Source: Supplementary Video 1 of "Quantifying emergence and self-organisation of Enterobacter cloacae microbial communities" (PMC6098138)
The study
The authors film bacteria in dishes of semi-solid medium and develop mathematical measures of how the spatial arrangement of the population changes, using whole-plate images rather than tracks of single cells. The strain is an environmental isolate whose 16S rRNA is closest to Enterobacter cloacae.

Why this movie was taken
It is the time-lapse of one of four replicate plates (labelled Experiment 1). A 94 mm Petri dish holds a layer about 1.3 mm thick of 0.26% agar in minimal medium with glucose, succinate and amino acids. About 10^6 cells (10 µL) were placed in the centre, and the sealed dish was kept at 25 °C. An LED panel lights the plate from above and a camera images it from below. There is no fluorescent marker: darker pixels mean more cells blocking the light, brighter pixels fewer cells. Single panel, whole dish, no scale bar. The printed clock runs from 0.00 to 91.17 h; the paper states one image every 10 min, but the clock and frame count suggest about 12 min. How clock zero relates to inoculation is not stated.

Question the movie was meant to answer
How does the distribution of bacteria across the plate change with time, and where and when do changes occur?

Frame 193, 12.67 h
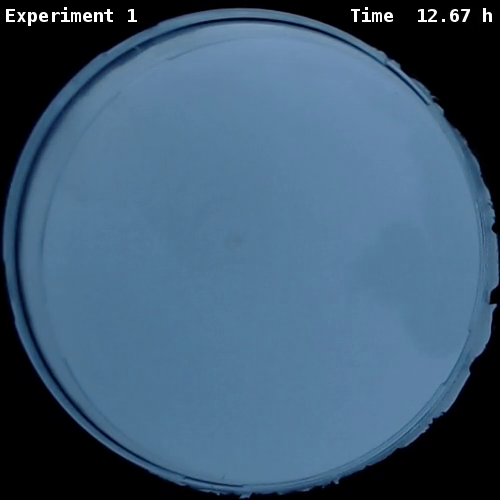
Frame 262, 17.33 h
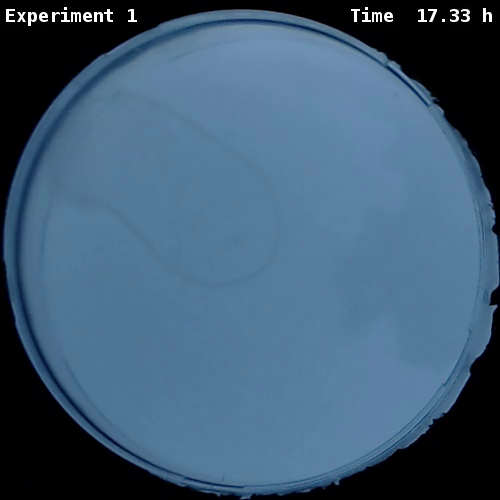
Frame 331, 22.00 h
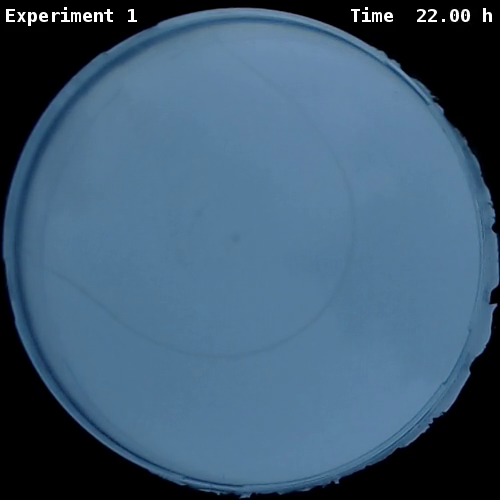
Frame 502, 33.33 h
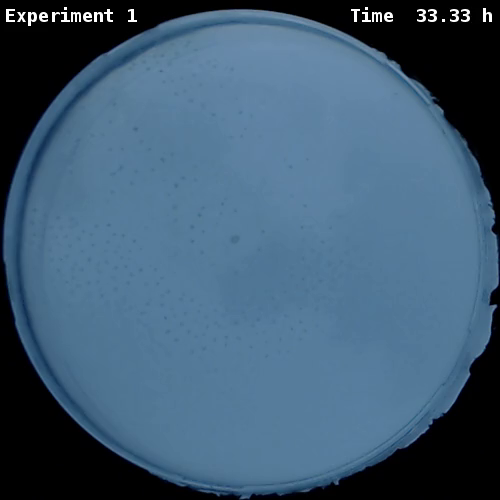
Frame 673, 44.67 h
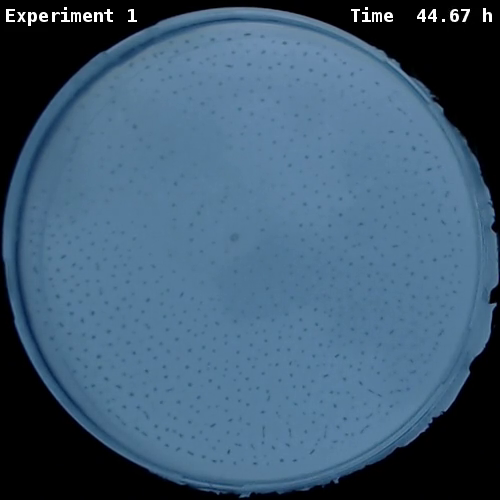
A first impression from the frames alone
Softening of the dark rim line may reveal otherwise invisible, evenly spread cells. Seen: the crisp dark rim and thin gel-edge line beside the tongue are sharp to about 10 h, weaken at 12.7-15.5 h as that gel darkens, and are diffuse by 17.3 h. Rim segments not yet reached by the band stay crisper at about 20-23 h and are softer later. The rim does not visibly regain its original sharpness by 91 h. Inference: scattering by bacteria at the wall could blur this edge, giving a readout of dispersed cells that the notes call unreadable. Lasting softness would then favour dispersal over full lysis. Condensation or a meniscus change is a strong alternative.

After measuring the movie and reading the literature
Blurring dish rim may reveal unseen spread-out bacteria
In all four filmed dishes the sharp dark outline blurs hours before the visible ring of bacteria gets there, partly sharpens while bacteria are gathered into spots, and blurs again as the spots dissolve, which suggests, without a cell-free control, that it reports otherwise invisible spread-out cells.

The cause here is untested: there is no sterile plate, no cell count of the margin gel and no clean focus control. What follows separates what the pixels show from what they suggest.

Crowded bacteria look dark in these plates, but evenly spread cells give only faint dimming. The question was whether the softening rim of the dish betrays those spread cells.

The softening is real. In the main movie the rim is unchanged to 10 h, then loses about half its depth and two thirds of its edge gradient by 30 h. It starts at 12 h beside the tongue and at up to 23 h elsewhere, following the shape of band arrival. All four plates soften; the match with arrival is strong in plates 1-3 (r 0.83-0.98) and weak in plate 4 (0.42).

Two details change the first reader's account. First, the rim leads the visible band, by a median 7-8 h at first softening and 3-6 h by stricter thresholds. Open gel also darkens by about 1-2% ahead of the band, in 20 of 20 radius windows. The simplest reading is a diffuse population ahead of the band; cells in that position are already noted for related strains (PMC6448878).

Second, softening partly reverses. Away from the tongue, about 268 of 309 sectors sharpen while aggregates stand and soften as they dissolve; in tongue sectors, where aggregates are sparse, about 4 of 49 do. Rim depth and aggregate signal correlate over time at 0.84-0.95. Depletion and return of dispersed scatterers would give this; fog, drying or focus would not readily.

Several measurements cut the other way. Local recovery follows local aggregate signal weakly (rho 0.17-0.51), and the rim peaks 4-5 h before aggregates in plates 1 and 3. Same-angle comparison between plates is mixed, with one negative pair, so a shared directional gradient could contribute. Thin-line timing tracks arrival well in plate 1 only. Inner gel often brightens after the band while the rim stays soft. Condensation is present: in plates 2 and 4 its patches usually leave the rim crisp for about 10-14 h, but in plate 3 and the main-plate tongue patch and softening coincide. Sideways-guided light could exaggerate the lead.

Persistent blur argues against optical clearing, not against death: debris scatters too. The source paper states that disintegration equalises cells but does not measure it. Reading growth from a blurred marker is published for broth (PMC5191158). What is left as new is the rim's timing and partial reversal in four plates. A sterile plate and a printed grid above the gel would settle it.

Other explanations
1. Condensation (about 12% as main cause). For: fog-like patches with wavy edges grow from about 4-10 h; slow late blurring could be fog; in plate 3 (9 sectors) and the main-plate tongue the dark step coincides with softening (plate 3 median delay 0 h, depth change -0.218), so the two cannot be separated there. Against: plates 2 (31 sectors with an early step) and 4 (25 sectors) have median delays of 9.6 and 13.6 h and median depth change -0.006 and 0.001; main has 33 sectors, delay 5.6 h, depth change -0.039. A few sectors go the other way (plate 2 at 350-356 degrees, plate 4 at 106). Fog does not readily explain re-sharpening with the spots.
2. Plate-wide directional gradient (heat, tilt, drying) driving both tongue and blur (about 7%). For: the tongue points upper-left in all plates, and the mixed between-plate comparison. Against: re-sharpening in step with spots.
3. Meniscus or gel change (about 4%). Against: the thin line, 19-27 px further in, fades too, and the change partly reverses.
4. Focus drift, exposure or compression (about 2%). Against: timing depends on angle, and band and spots are resolved in frames where the rim is soft. My outer-annulus sharpness test fell in all plates, from 17-22 at 5 h to 12-16 at 25 h; it includes part of the rim, so it neither excludes nor supports this rival.
5. Light guided sideways from cells nearer the band. This keeps the cell link but makes the lead partly optical. Darkening of open gel ahead of the band argues against it without excluding it.

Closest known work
Nearest: PMC6448878 (opened, passages), E. cloacae complex swarm bands in 0.26% agar at 25 °C. It states that cells are found in front of the high-density band (its S1 Movie) and that the Keller-Segel model predicts this leading edge; the link to band speed was not examined. Same: a leading population ahead of the band. Differs: no lead time and no rim readout in the passages read.
PMC5191158 (opened, passages): bacterial growth in broth measured by how it blurs a striped marker behind the vessel. Same: loss of edge contrast as a turbidity readout. Differs: liquid culture, deliberate marker, no spatial pattern.
PMC8759663 (opened, passages): E. cloacae aggregates form, move, merge and dissolve after 36 h. Same: aggregate life cycle. Differs: no edge-blur measure of the dispersed phase in the passages read.
PMC6098138 (source, opened): asserts equalised distribution after disintegration.
Left as new: the timing of the rim blur against the band, and its partial reversal with the aggregates, in these four plates.

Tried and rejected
Visible band arrival as the trigger: rejected, softening leads it. Two-way fixed-effects fit of gel darkening: linear trend not identifiable, so only kinks can be read. First interior-lead analysis gave no output and was rerun. Outer-annulus focus control: fell in all plates but contaminated by the rim, so uninformative. Sector-by-sector match of recovery amplitude to aggregate signal: weak. Same-angle differences between plates: mixed, one pair negative. Thin-line timing against arrival: weak outside plate 1. Searches for dish-rim contrast as a cell readout found only the marker-blur method.

